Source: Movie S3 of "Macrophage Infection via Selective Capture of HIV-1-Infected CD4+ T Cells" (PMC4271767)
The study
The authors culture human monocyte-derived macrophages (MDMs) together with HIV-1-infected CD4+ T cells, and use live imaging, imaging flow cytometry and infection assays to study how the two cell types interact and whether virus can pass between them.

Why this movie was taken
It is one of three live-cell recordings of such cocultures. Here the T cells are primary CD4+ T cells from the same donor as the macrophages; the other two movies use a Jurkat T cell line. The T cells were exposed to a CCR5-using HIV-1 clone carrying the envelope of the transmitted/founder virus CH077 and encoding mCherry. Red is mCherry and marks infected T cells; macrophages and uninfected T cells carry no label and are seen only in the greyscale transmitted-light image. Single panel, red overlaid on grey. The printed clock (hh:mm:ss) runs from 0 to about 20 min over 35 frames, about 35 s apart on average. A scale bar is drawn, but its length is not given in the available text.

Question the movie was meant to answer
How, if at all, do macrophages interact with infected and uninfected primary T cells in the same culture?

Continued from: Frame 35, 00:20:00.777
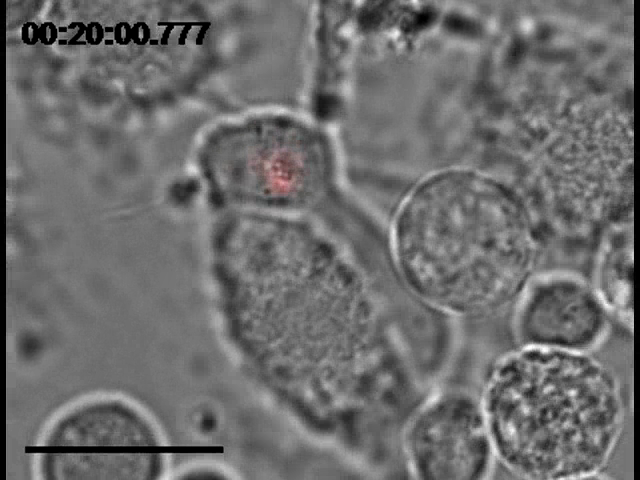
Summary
Macrophages survey neighbouring cells with actin-driven ruffles and can take up altered cells; HIV-1 Env on an infected T cell could also engage their CD4 and CCR5. At 0:00 one compact mCherry-positive T cell lies on or against probable macrophage margins. By 2:20 its body is lost in a flattened, elongated cell and mCherry is undetected, then returns by 5:00, too soon for new synthesis; focus or redistribution probably hid it, and neighbouring outlines change focus as it returns. By 7:00 the signal forms a compact oval beside a pale, nucleus-like region in a smooth ovoid covering about three times the area of the original T cell. That carrier shortens and is drawn against a macrophage (8:20–13:00), probably by actomyosin contraction. It spreads a lamella, folds it into an arm by 16:40, then crawls toward it: the arm lengthens between the granular macrophage and the large unlabelled cell while the opposite process is withdrawn by 20:00. mCherry ends as a small granular patch. I favour a macrophage holding T-cell material, but a motile infected T-cell blast remains possible. Unlabelled round cells, probably mostly uninfected T cells, touch and deform reversibly without visible uptake.

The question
Partly. The infected T cell or its material stays in active contact with probable macrophages for 20 minutes, and may have been taken up early. The strongest support is the change from a separate labelled body at 0:00 to signal enclosed within a much larger cell at 7:00, then confined and absent from the arm. In the companion recording of mCherry-labelled Jurkat cells, macrophages holding infected cells show the same arrangement, a labelled mass beside a pale nucleus, while a free infected cell there is labelled nearly to its edge. No cup or closed phagosome was seen here, and the carrier's identity is uncertain. Unlabelled cells remained outside their neighbours at every time shown, despite contacts. This is consistent with preferential capture of infected cells, but one infected cell cannot establish selectivity. Virus transfer to, or infection of, a macrophage is not shown.

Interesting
1. mCherry stays granular and off-centre, and is undetected in the arm and outer process after 16:40. It could be enclosed in phagosomes, or excluded by a T-cell nucleus and thin protrusions. Infected T cells can also fuse with macrophages, which spreads viral Gag diffusely through the cytoplasm (PMC10067447); confined signal argues against complete mixing. Confidence in phagosomes: low to moderate. Test with CD14 and CD3 labels, a membrane dye and confocal z-stacks.

2. Total displayed mCherry at 20:00 is about one seventh of its 7:00 value. It rose and fell repeatedly on the way, recovering by about half after 19:20, so focus and redistribution explain much of this; bleaching may add to it. mCherry keeps fluorescing in lysosomes (PMC3931630). Confidence in digestion: low. Test with whole-volume intensity, a bleaching control, a pH-sensitive dye and bafilomycin.

3. Small unlabelled cells repeatedly flatten against the granular round cell, then regain their shape, and the carrier's arm slides past the large unlabelled cell without wrapping it. Adhesion may be separable from engulfment, with healthy T cells lacking an "eat-me" signal or protected by CD47. Confidence: good for reversible contact, low for mechanism. Test with viability and annexin V staining, cell-identity markers, and CD47 or Env blockade across many contacts.

